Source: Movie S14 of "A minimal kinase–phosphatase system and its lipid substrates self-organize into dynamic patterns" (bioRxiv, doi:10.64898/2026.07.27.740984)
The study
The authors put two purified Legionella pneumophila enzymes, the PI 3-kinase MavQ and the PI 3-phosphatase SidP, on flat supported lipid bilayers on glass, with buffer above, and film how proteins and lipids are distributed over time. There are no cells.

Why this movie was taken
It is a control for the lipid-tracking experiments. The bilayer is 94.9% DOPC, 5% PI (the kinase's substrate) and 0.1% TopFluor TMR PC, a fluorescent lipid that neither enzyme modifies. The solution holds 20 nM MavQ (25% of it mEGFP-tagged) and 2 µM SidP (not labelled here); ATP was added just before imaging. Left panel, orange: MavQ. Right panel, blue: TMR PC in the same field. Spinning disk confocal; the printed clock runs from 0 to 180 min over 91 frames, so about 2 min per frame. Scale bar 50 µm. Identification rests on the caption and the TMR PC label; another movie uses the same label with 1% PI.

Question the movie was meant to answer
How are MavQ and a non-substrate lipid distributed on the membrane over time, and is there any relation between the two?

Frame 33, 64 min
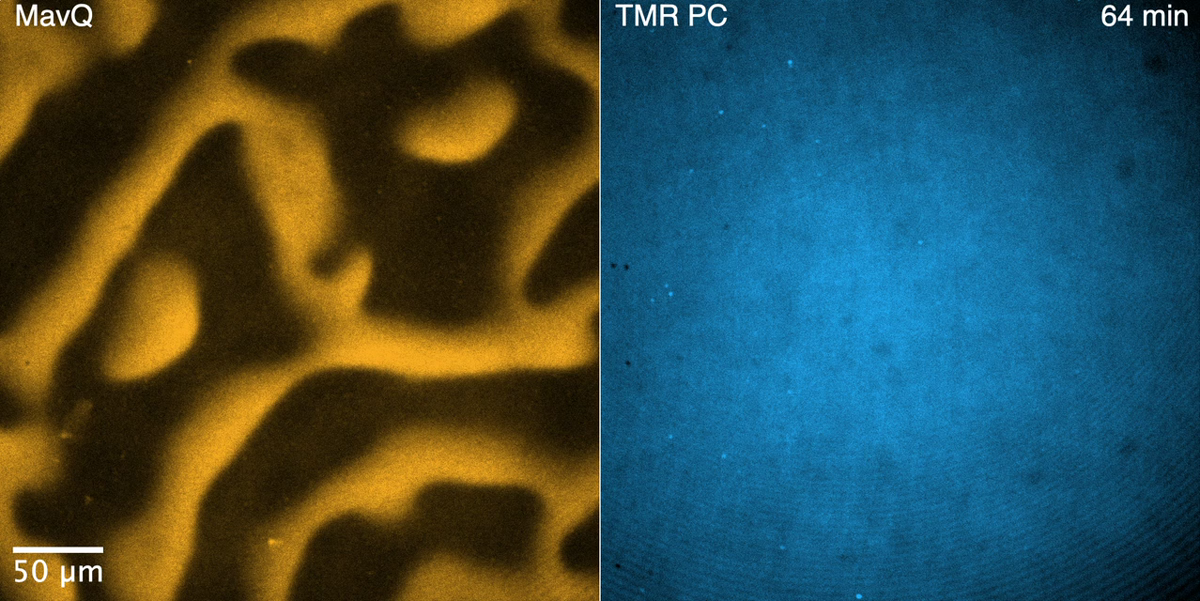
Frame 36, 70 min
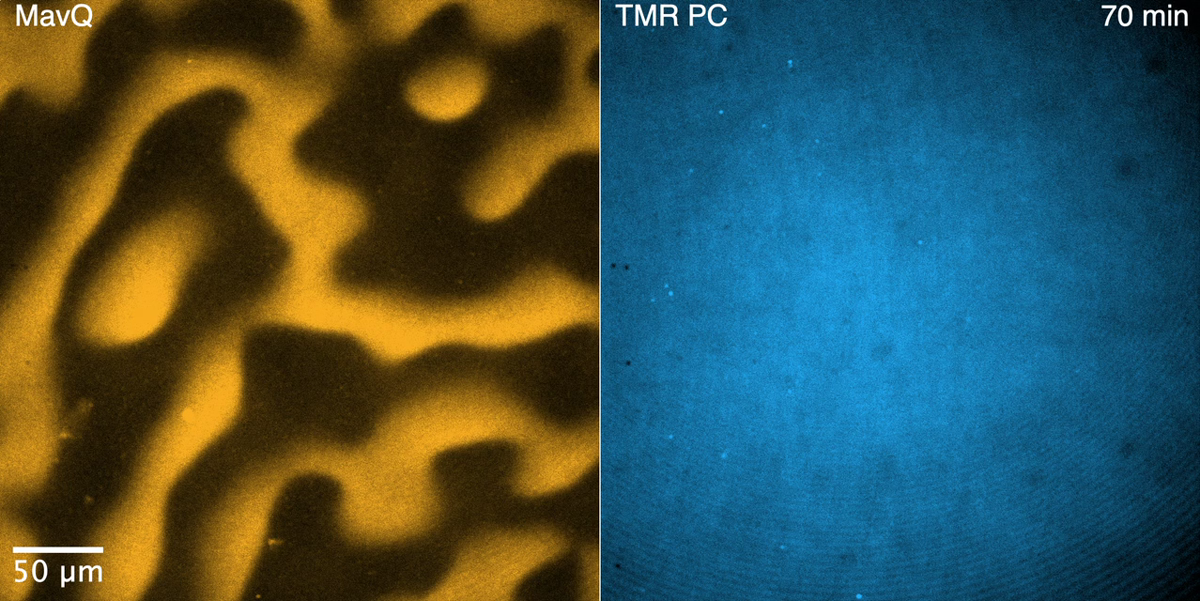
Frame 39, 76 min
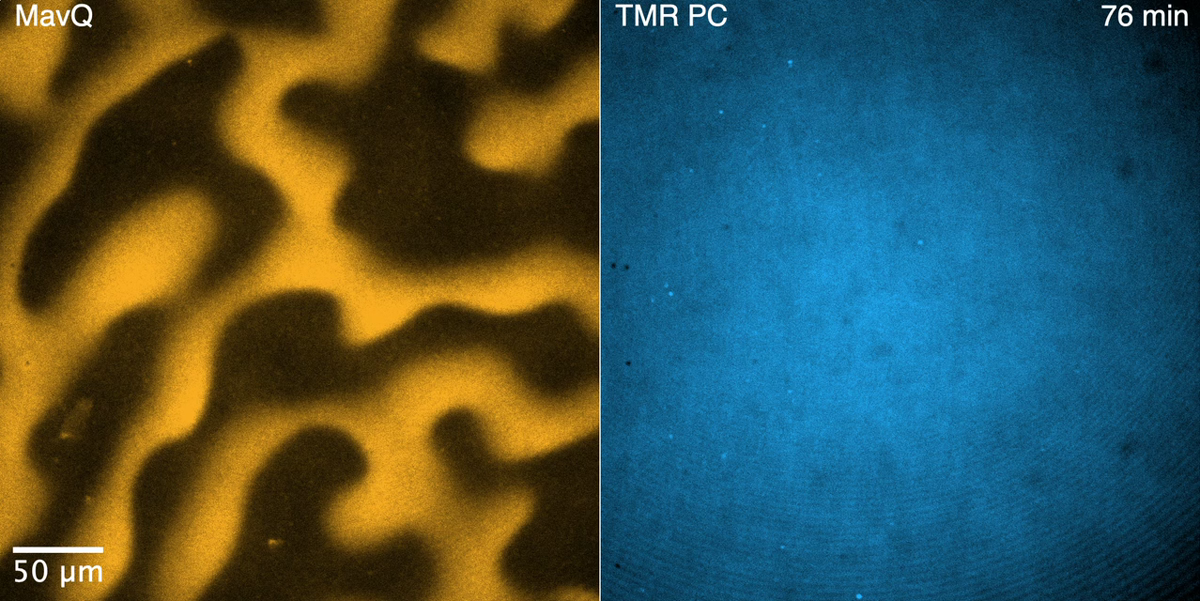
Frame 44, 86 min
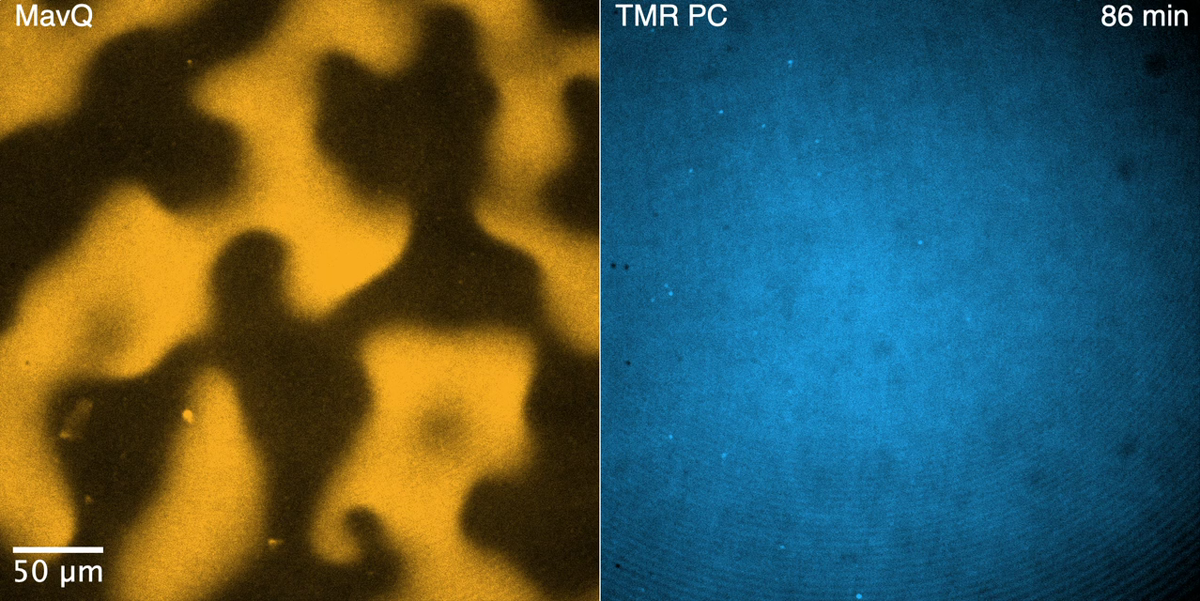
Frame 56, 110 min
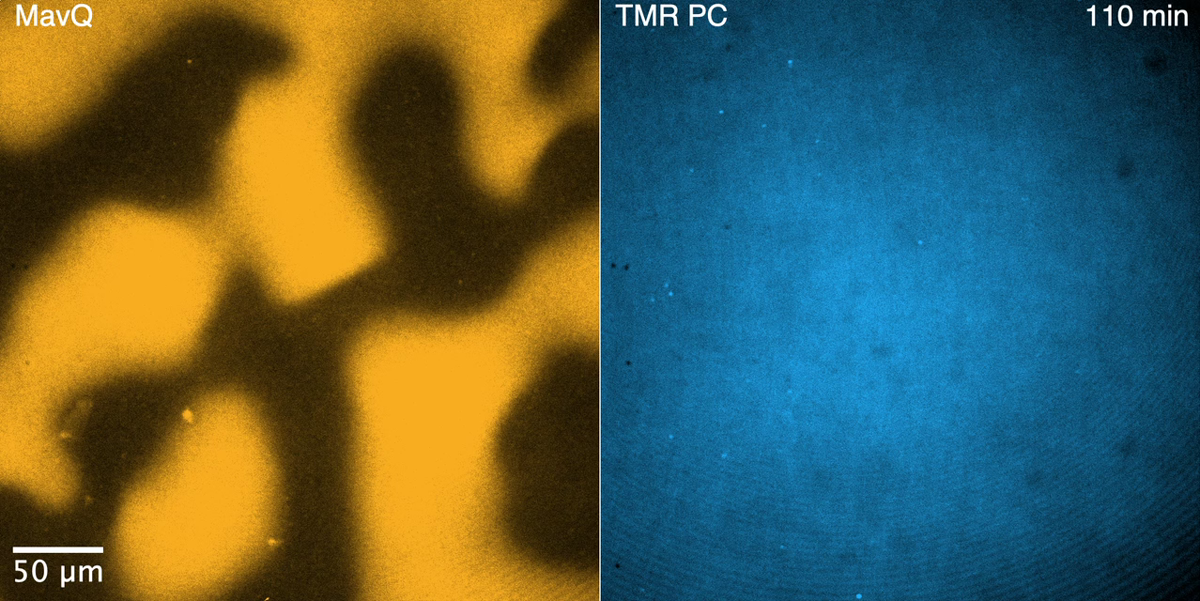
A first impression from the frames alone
Travelling waves change spontaneously into broad, slowly moving MavQ domains. Narrow bands that repeatedly cleared from within become connected, then broad, and by about 110 min MavQ domains no longer hollow out. Typical edge speeds fall from 4-5 to about 1 µm/min, while coverage rises from under 20% to about half the field. No component was added, so the closed system seems to drift through a change from an oscillatory or excitable state toward near-balanced fronts or bistability. The cause could be slow MavQ accumulation, SidP loss or a changing ATP/ADP ratio.

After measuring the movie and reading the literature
Protein waves slow into near-stationary membrane patches
On an artificial membrane, travelling waves of a Legionella lipid kinase slow about tenfold between roughly 50 and 110 minutes and settle into broad patches that barely move, a change that the source paper already describes.

MavQ is a kinase that binds the lipid it makes, and SidP removes that lipid. Early in this movie MavQ bands sweep the membrane and clear behind themselves; later they stop clearing. No movie adds or removes a component during a run, so the cause is untested.

The first reader's observation is right. Median edge speed falls from 5.1 µm/min at 10-25 min to 2.3 at 60-80 and 0.62 at 90-110, while coverage rises from 20% to 46% and then 52%. Domain interiors, 83-98% of which cleared within 10 min up to frame 26, stay filled from frame 46 on (2-5% cleared). Fixed thresholds move the arrest by at most 4 min here. Late cores clip on the display, and unclipped pixels are steady, so strong hidden waves are unlikely but weak ones are not excluded.

Three of five other movies opened show sustained arrest below 1 µm/min: S15, S4 and part of S6. S3 only slows. S12, nominally the same enzymes and total PI, still waves at 180 min. In S6, 7 of 13 scored panels arrest: all six at 10-20 nM MavQ, one of seven at 2-5 nM, and sooner with more MavQ (rho -0.85). There is no fixed clock. Light is not needed: a well kept dark for 180 min shows the same domains.

Slow MavQ accumulation is my leading cause, at only about 40%. MavQ keeps binding for hours even without SidP, and more MavQ means earlier arrest. But a test of a shared threshold failed: signal and coverage at arrest differ widely between panels, and 10 nM wells and S3 slow without gaining coverage. Coarsening or redistribution is a close second. More SidP brings earlier arrest at 20 nM, hardly matters at 10 nM and does the reverse at 5 nM, so SidP loss is disfavoured, not excluded. ATP exhaustion would need about four turnovers per second from every MavQ (amounts; my arithmetic). Bistability and balanced fronts are not shown: S15 coverage climbs to 85%.

The phenomenon is not new. The preprint says waves 'ultimately condensed into quasi-stationary patterns' under most conditions and shows end states, a kymograph, a dark control and a 60 v 180 min grid. Figures S4 and S6 add no time course of this change. I did not find there speed or coverage against time, arrest times or a cause. Among other papers, the Min system changes pattern type as protein densities drift. What remains is a modest lead: measure arrest times in replicate wells, and add MavQ, SidP or ATP late.

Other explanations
Coarsening or redistribution of lipid and MavQ at fixed composition (~30%): fits 10 nM wells and S3, where speed falls without a rise in coverage; no lipid-flux measurement was made late.
ATP fall or ADP/phosphate build-up (~15%): fits earlier arrest with more MavQ, and with more SidP at 20 nM. Against: 1 mM ATP in 100 µL is 100 nmol against 2 pmol MavQ, so using half in 100 min needs about 4 per second from every MavQ; a weaker kinase facing SidP should lose MavQ, yet S14 coverage rises. Product inhibition not tested.
SidP loss as main clock (~10%): at 20 nM MavQ more SidP arrests EARLIER (98, 64, 58 min at 50x, 100x, 200x) and at 10 nM hardly matters (136, 130, 128), against simple loss. But at 5 nM the only panel that arrests has low SidP (20x, 110 min; 50x-200x do not), which fits it.
Light damage or bleaching (<3%): a well kept dark for 180 min shows the same domains (1 of 1 in S4, Fig. S2F); S12, filmed for 180 min, does not arrest (its light dose is not known to be equal).
Evaporation from the open chamber (~2%): untested.
Clipping or thresholding (<2%): fixed thresholds shift arrest by at most 6 min in the 3 arresting full-field movies.

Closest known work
Nearest: PMC13483921, the source preprint (opened under its DOI): same phenomenon, conditions and dark control. Left as new: only the time-resolved speeds and arrest times, from its own movies.
PMC9388104 (opened, passages): Min patterns change type over time in one chamber as conserved protein mass redistributes, with total densities as control parameters; differs in system, wedge-shaped bulk and end state (standing waves).
PMC8155659 (opened, passages): Min patterns on flat bilayers include travelling waves and quasi-static patterns, switched by protein concentration; set between wells, not by time.
PMC9470164 (opened, passages): PIP5K against a 5-phosphatase forms bistable lipid domains on bilayers; no wave phase described in the passages read.
PMC4905281 (search abstract only): Rho cortex passing from excitable waves to a static zone, in cells.

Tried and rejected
Loading to a fixed MavQ threshold: tested in a check and not supported (signal at arrest 33-94 within the 10 nM row; coverage 12-53% over 7 panels). SidP ordering as a general rule: rejected (20 nM for, 10 nM flat, 5 nM reversed; pooled rank correlation with fold SidP -0.38, p 0.20). TMR PC as an unclipped readout of hidden waves: rejected, noise inside late domains 1.5% against 1.7% for the same pixels early, so it fails its positive control. Threshold artefact: rejected. Light dose: rejected by the S4 dark well. Fixed clock since ATP addition: rejected, arrest runs from 58 min to beyond 180 min. The S3 no-SidP 'speed' of 0.6-0.8 is threshold noise on a uniform layer and was not used. Comparing intensity across movies assumes equal display ranges, which is unknown.

